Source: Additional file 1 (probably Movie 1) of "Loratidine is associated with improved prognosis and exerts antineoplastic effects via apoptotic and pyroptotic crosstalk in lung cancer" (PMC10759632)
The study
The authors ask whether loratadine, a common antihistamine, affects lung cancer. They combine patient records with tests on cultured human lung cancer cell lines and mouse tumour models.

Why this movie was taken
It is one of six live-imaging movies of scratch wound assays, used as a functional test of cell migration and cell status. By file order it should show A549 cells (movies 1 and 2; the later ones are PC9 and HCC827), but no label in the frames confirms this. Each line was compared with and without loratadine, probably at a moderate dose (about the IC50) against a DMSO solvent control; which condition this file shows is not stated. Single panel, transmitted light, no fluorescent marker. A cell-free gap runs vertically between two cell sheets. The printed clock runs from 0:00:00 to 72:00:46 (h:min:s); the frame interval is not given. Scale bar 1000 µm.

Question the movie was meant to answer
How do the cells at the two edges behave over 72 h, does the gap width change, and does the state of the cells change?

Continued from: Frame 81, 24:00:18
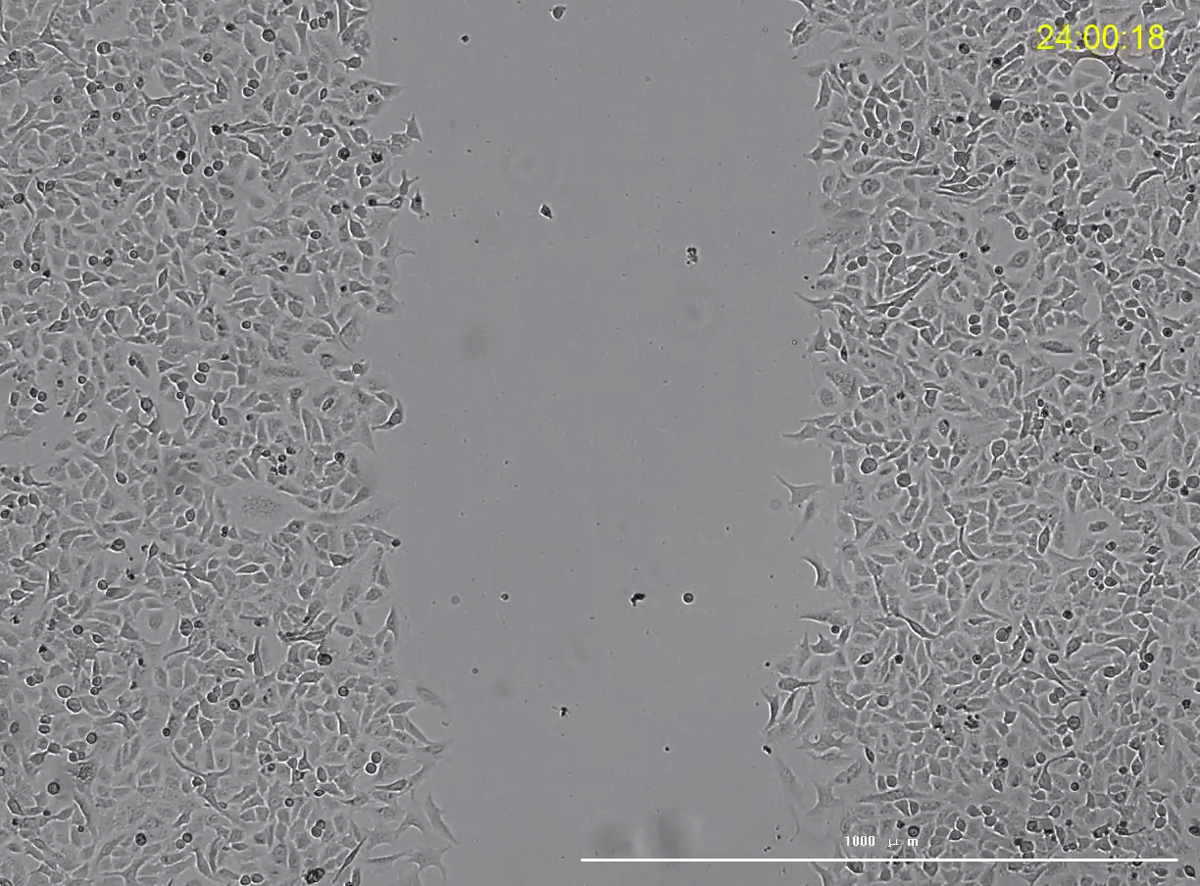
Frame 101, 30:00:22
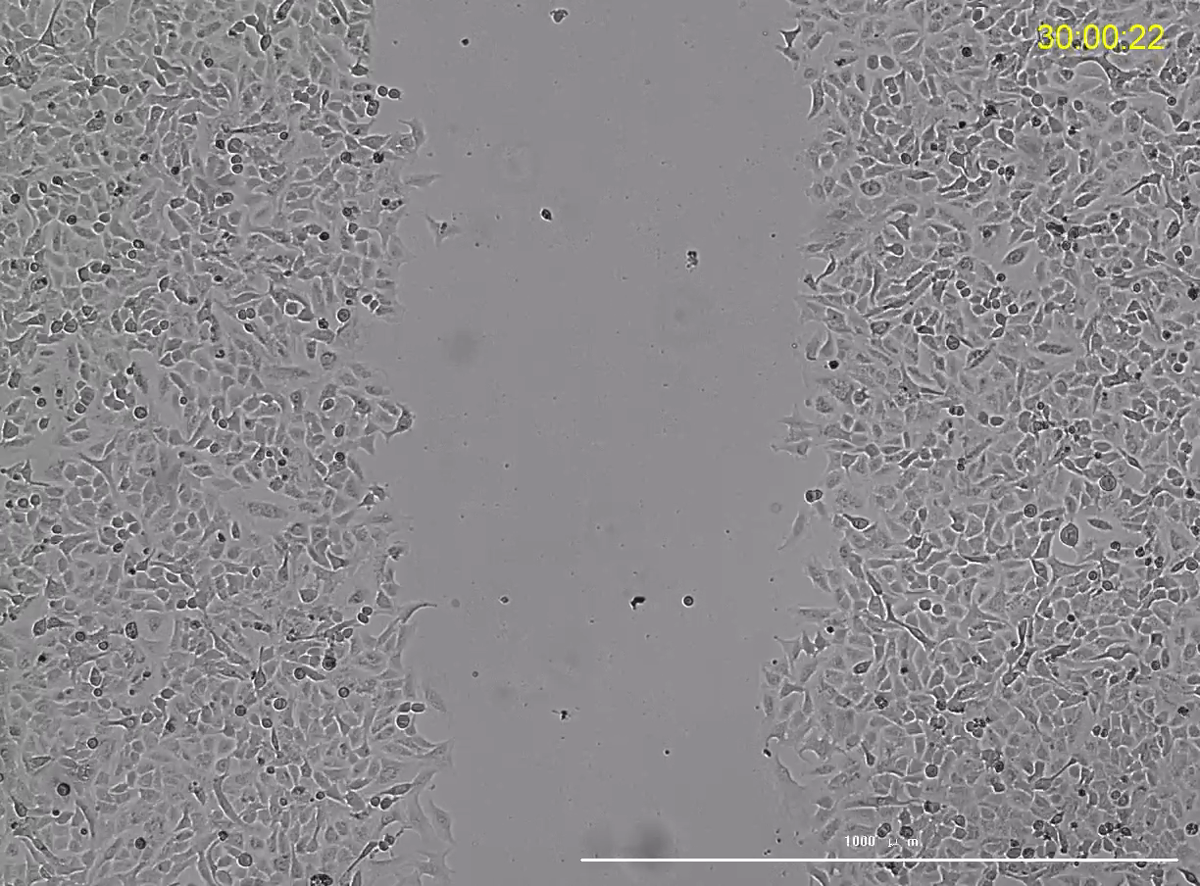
The sheets keep multiplying, and the leading cells themselves are cycling. The spindle-shaped neighbour of the lone forked cell divides between 27 and 28 h, and its two daughters spread within an hour. The forked cell keeps its shape to 29 h, then withdraws its processes, and at 30 h a pair of round cells lies just behind its former front. Its earlier failure to advance was therefore probably not a sign of dying. New pairs also appear on the opposite margin. Mitotic rounding dismantles adhesions and withdraws protrusions, so division temporarily costs these cells forward reach.

The fronts nevertheless keep creeping, at nearly 2 µm per hour each, and the gap falls to roughly 655 µm. One compact border cell breaks free and crawls about 40 µm, mostly within two hours, then settles into a star shape. Competing protrusions probably cancel its traction, as proposed for the forked cell. Another border cell stretches out a pointed process lower down, without followers.

The angular cell in the gap is compact again, so any attachment was not sustained. Interior pairs are plentiful, though sharper focus makes them more obvious.

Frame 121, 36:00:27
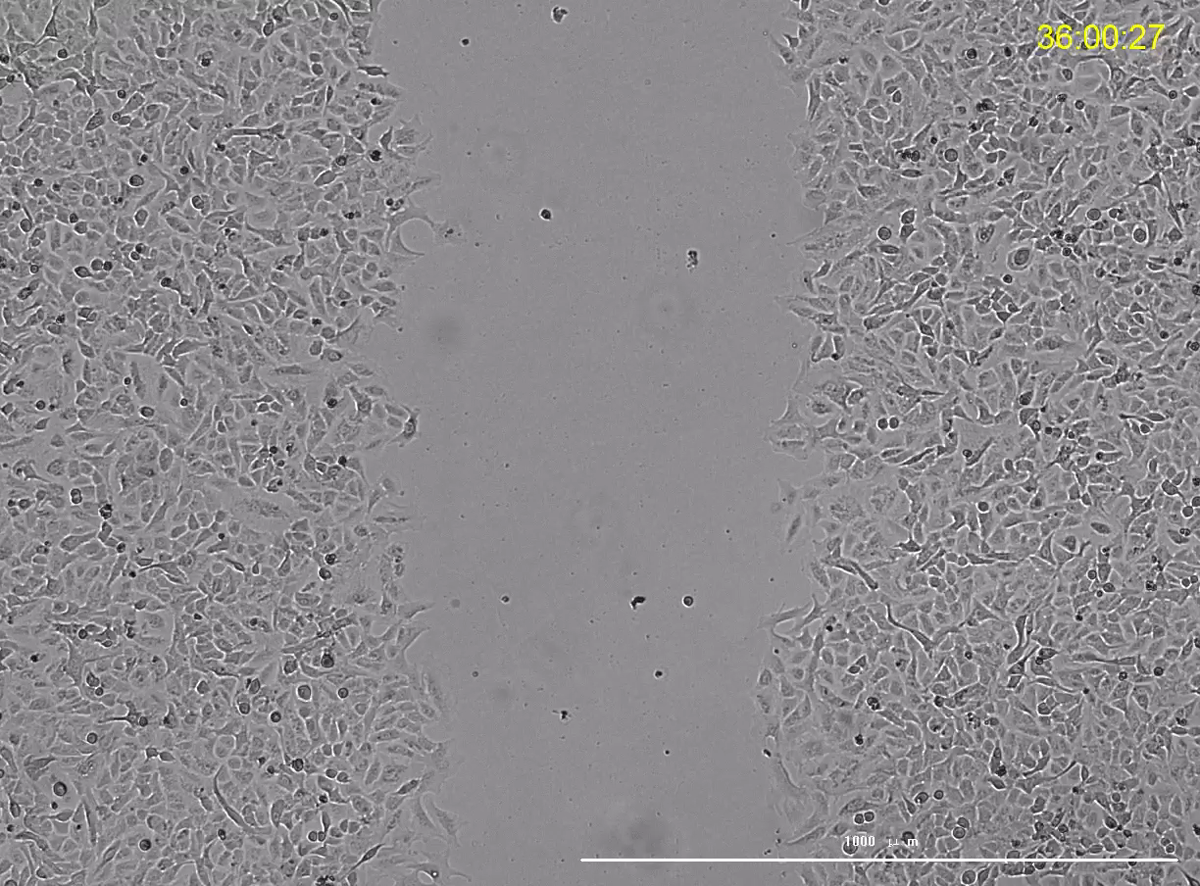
The border cells recover from division quickly and resume the slow advance. By 31 h the round pair seen at 30 h has spread again, and the daughter in front regrows the same forked outline, in nearly the same place, as its mother. Daughters are known to re-spread along retraction fibres into the mother's footprint (PMC7614879), so the division probably cost this leader only an hour or two of reach. The gap falls to about 635 µm, so each front still gains nearly 2 µm per hour.

Opposite, the star-shaped leader stops moving and flattens into a thin, irregular cell around a compact cluster of dark granules. By about 33 h a border cell behind it extends an arm that touches the leader, while a cell below, probably one of a pair seen dividing at 32 h, becomes a smooth crescent. Together they outline a concave arc that holds to 36 h. Such an arc probably reflects actomyosin tension between anchored adhesion sites, which would resist forward movement.

In the interior, large round cells come and go within about an hour and new pairs appear, so the cells are still cycling. Small clusters of dark, round cells persist, suggesting limited death, while most cells stay spread.

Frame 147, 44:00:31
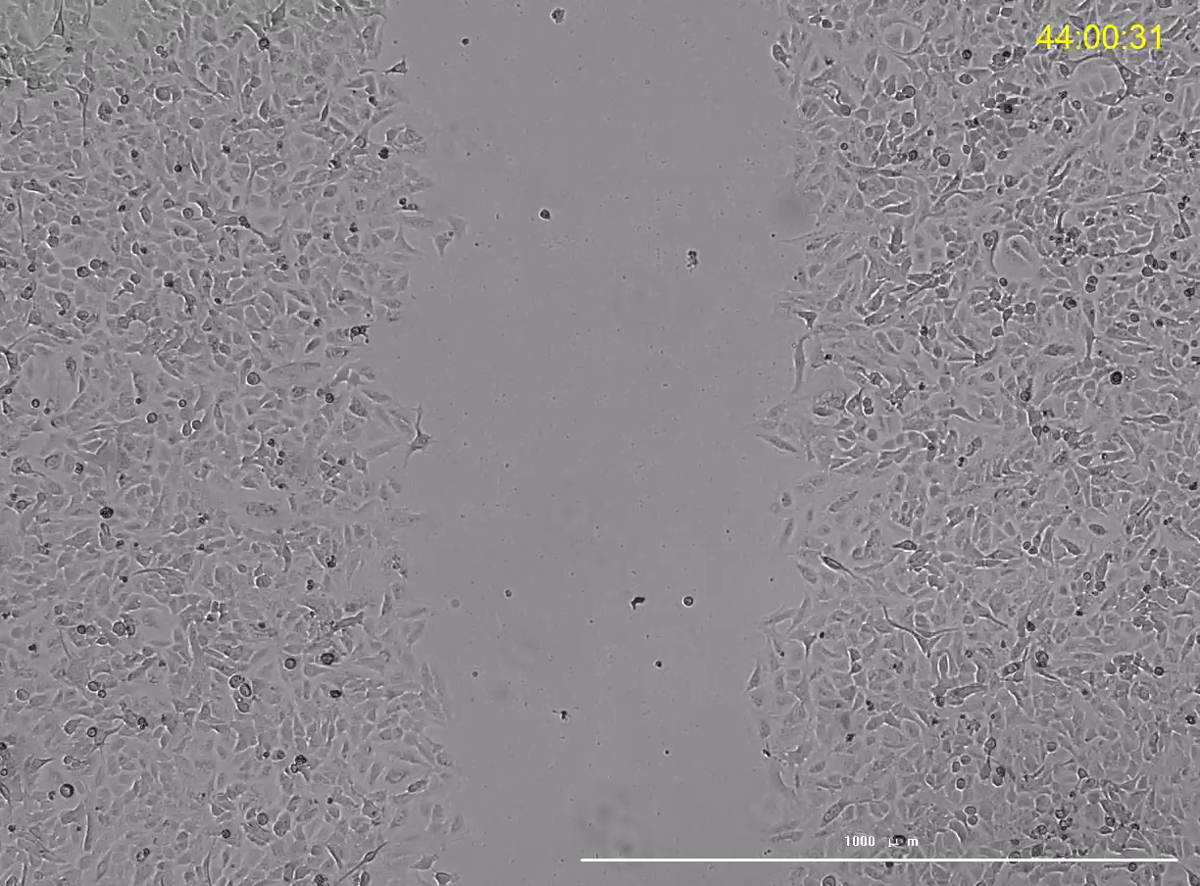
The leading cell opposite the forked daughters now divides too. It stays flat, linked to the border cell by the arc's upper arm, until about 41 h. At 42 h two compact, bright-edged cells sit in its place, and by 43–44 h they are two spread, pointed cells side by side, as expected of daughters rebuilding adhesions. The arm no longer reaches them, so mitotic rounding probably released that tether, while the crescent cell below keeps its shape. The fronts keep creeping at nearly 2 µm per hour each, and the gap falls to about 605 µm. On the other margin, a border cell elongates into a spindle along the wound edge, so its polarity is not directed into the gap.

In the interior, round pairs flatten within about an hour. A very large cell that had rounded at 36 h divides abnormally: three lobes with sharp borders fill its place from 37 to 40 h, then the borders fade until one broad, flat cell with a single ridge remains by 44 h. This fits a failed, perhaps multipolar, cytokinesis leaving a polyploid cell, although overlapping daughters are possible without a nuclear marker. Dark round clusters persist, yet most cells stay attached.

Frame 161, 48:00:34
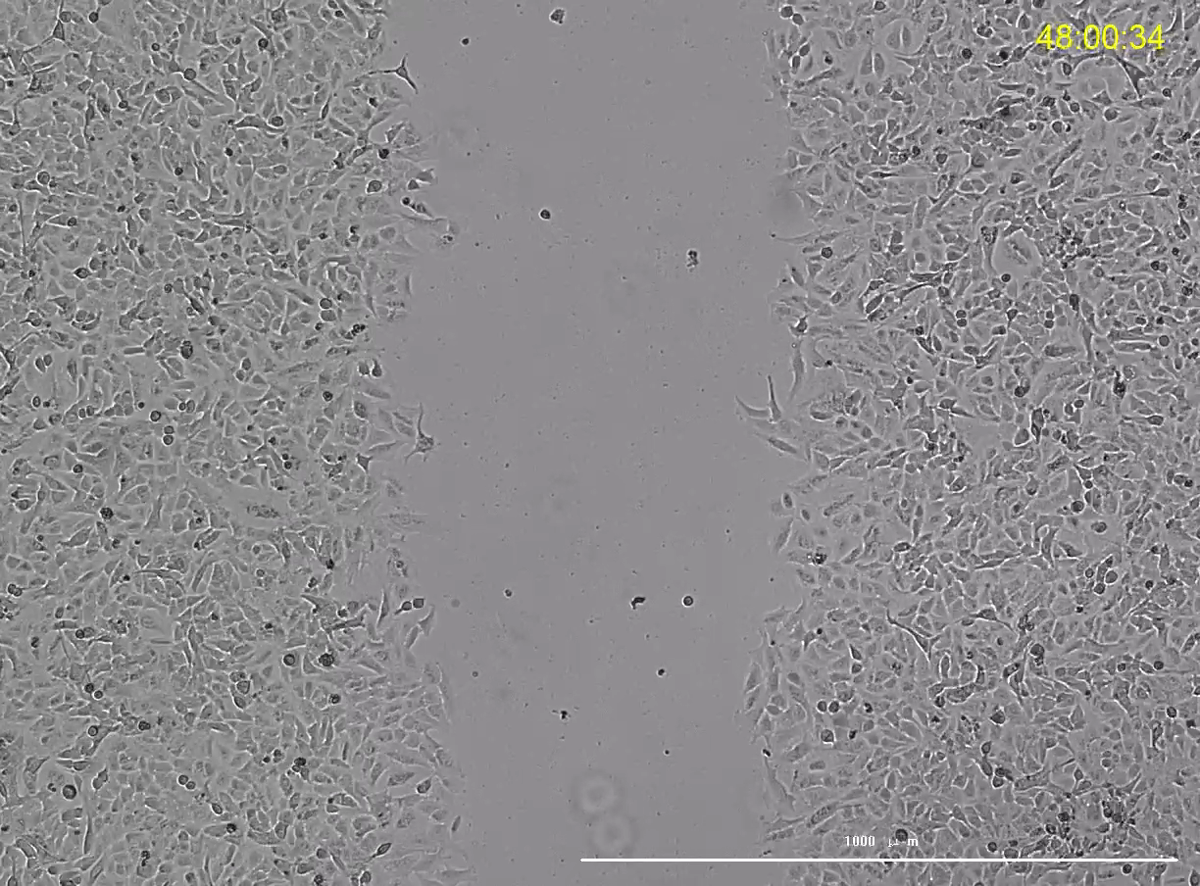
Border cells are still cycling, and the clearest advance follows a division. On one margin, a round pair appears among the pointed border cells at 45 h; an hour later the site holds two spread, forked cells, which reach about 40 µm further into the gap by 48 h. The timing fits daughters rebuilding adhesions and extending actin-driven protrusions into free space. Opposite, an edge cell becomes a pair at 46 h and two spread cells by 47 h, and further pairs sit at that edge at 48 h, so division continues on both fronts.

Elsewhere the fronts creep as before, at somewhat under 2 µm per hour each, and the gap is roughly 590 µm. The star-shaped border cell holds its place, while a triangular leader further along that margin loses its broad spread shape and becomes compact, again suggesting that protrusions are not sustained as traction.

A dark, lobed border cell shrinks to a beaded row of small bodies, consistent with apoptosis. The large flat cell with the ridged centre remains attached, and most of both sheets stay spread.

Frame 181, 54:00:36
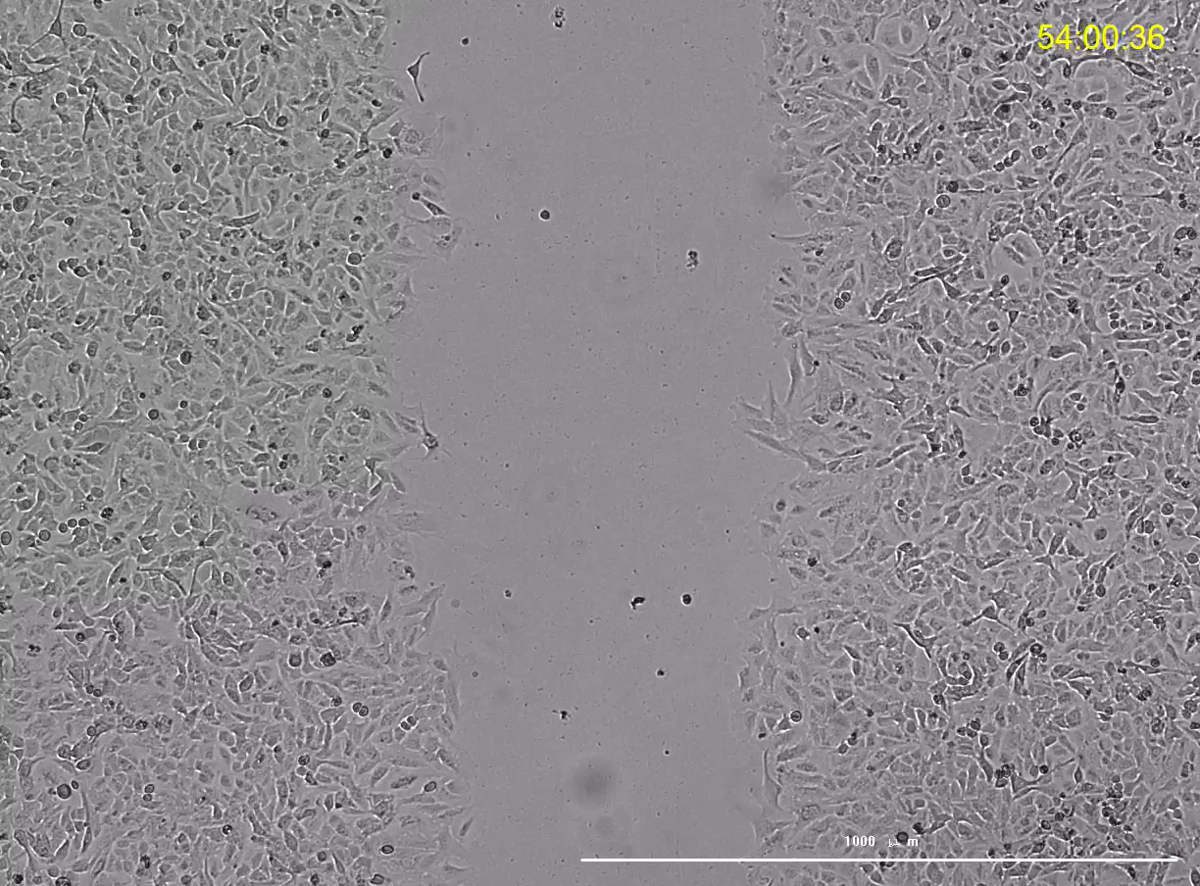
The border cells still gain much of their ground by dividing and re-spreading. Two round cells at one margin at 48 h are gone an hour later. Further along, an edge cell rounds at about 50 h, becomes a pair by 51 h and flattens by 52 h, as expected when mitosis briefly dismantles adhesions and the daughters rebuild them. The small advanced cells on that side have spread into a broad fan, probably through renewed lamellipodia, and opposite, elongated cells gather behind the forked leaders.

The star-shaped border cell finally breaks free of its sheet, but stretches mainly along the wound, so detachment has not given it polarity into the gap. Averaged along the margins, the fronts gain about 1.5 µm per hour each, and the gap is near 570 µm.

Several interior cells stay round for all six hours, too long for ordinary mitosis; they may be arrested, dying or loosely attached. Most neighbours remain spread.

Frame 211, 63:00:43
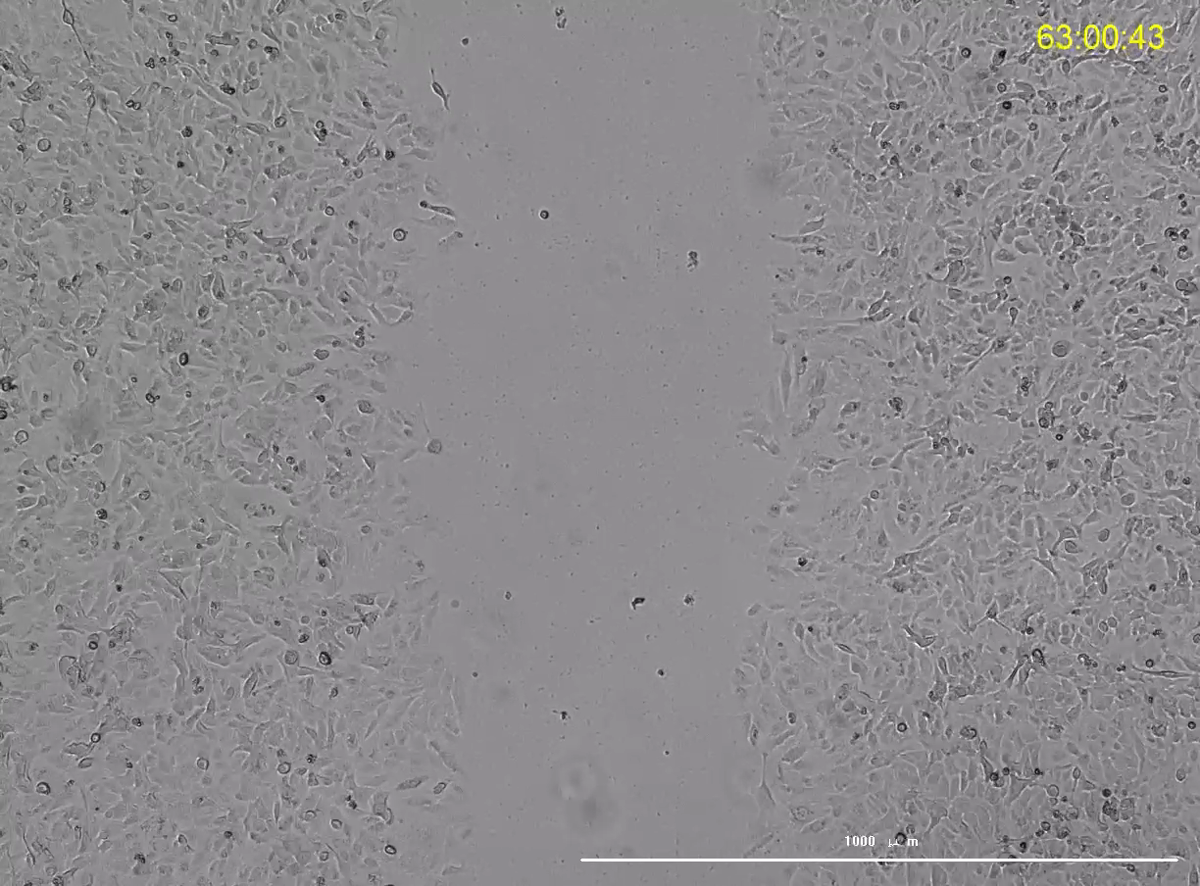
The fronts slow further: the gap narrows only from about 570 to 550 µm in nine hours, roughly 1 µm per hour per front, with advance and retraction along the margins nearly cancelling. The star-shaped cell that had broken free drifts about 25 µm along the wound until 60 h, held by opposed processes, then contracts into a compact spindle and moves some 25–30 µm outward. Losing its competing protrusions probably gave it one dominant front.

Other leaders lose their hold. The small advanced cells drop their broad fan and narrow, and the star-shaped leader further along is a rounded body with one thin process from about 55 h onward. Protrusive machinery still works, but lamellipodia are probably not stabilised by lasting adhesions.

Opposite, the long spindle beside the forked leaders rounds and divides between 61 and 62 h, and both daughters are elongating again at 63 h. A large smooth cell rounds behind the other margin between 62 and 63 h, probably entering mitosis. The sheets look sparser at 63 h mainly from softer focus, so this is not evidence of cell loss.

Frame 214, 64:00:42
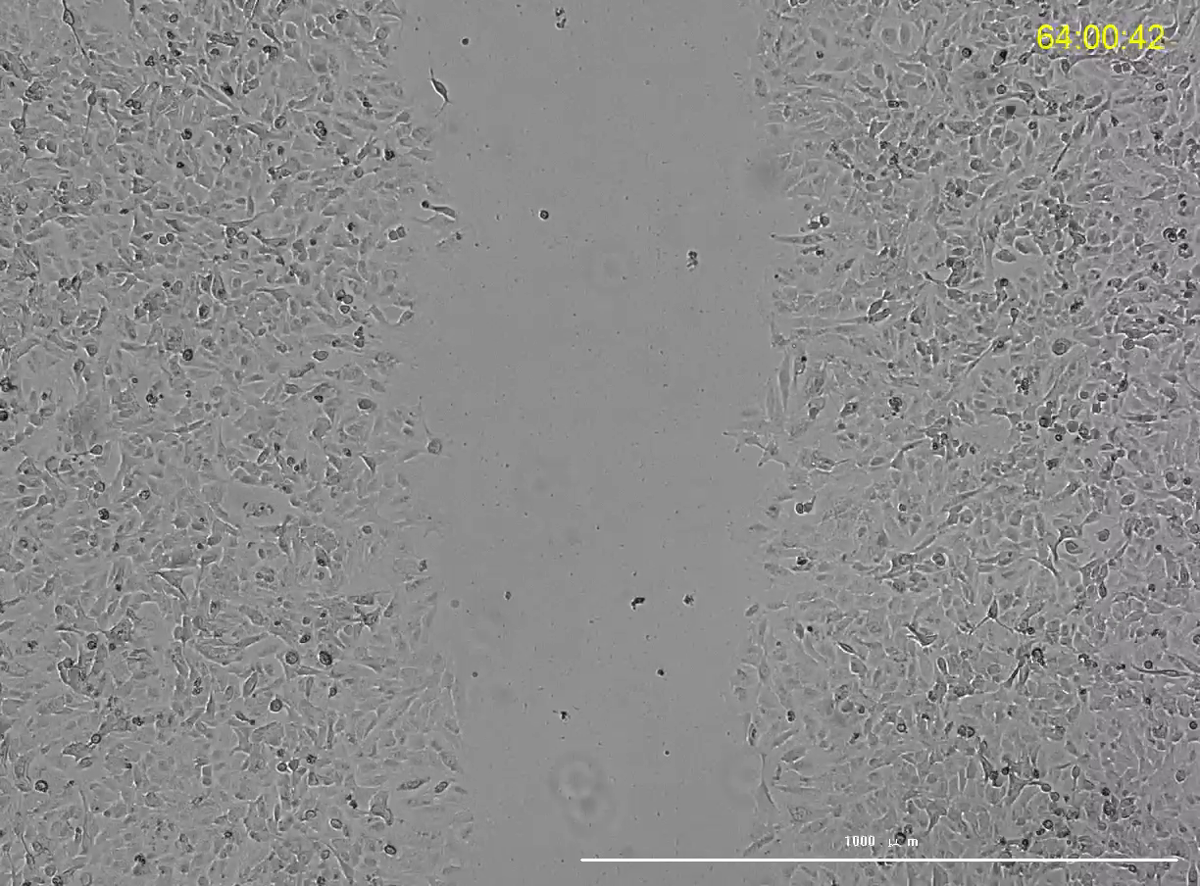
The cells are still completing mitosis at the wound edge, while the gap holds near 550 µm. The large smooth cell that had rounded near one margin by 63 h is now two smaller round cells side by side, confirming that it was in mitosis. Another sphere deeper in that sheet has likewise become a pair within the hour. On the opposite margin, two new pairs of round cells lie at or just behind the edge, probably fresh daughters that have yet to rebuild adhesions and spread.

Other border-cell movement is small. The two daughters of the spindle that divided two hours earlier have separated and extend thin branched processes, the front one reaching perhaps 20 µm further into the gap, although sharper focus makes them more distinct. Across the wound, the detached spindle stays put and the rounded leader keeps its single thin process, so protrusion still yields little traction. Both sheets look dense again in sharper focus, supporting the view that they had not lost many cells. The very large flat cell with a granular centre remains attached.

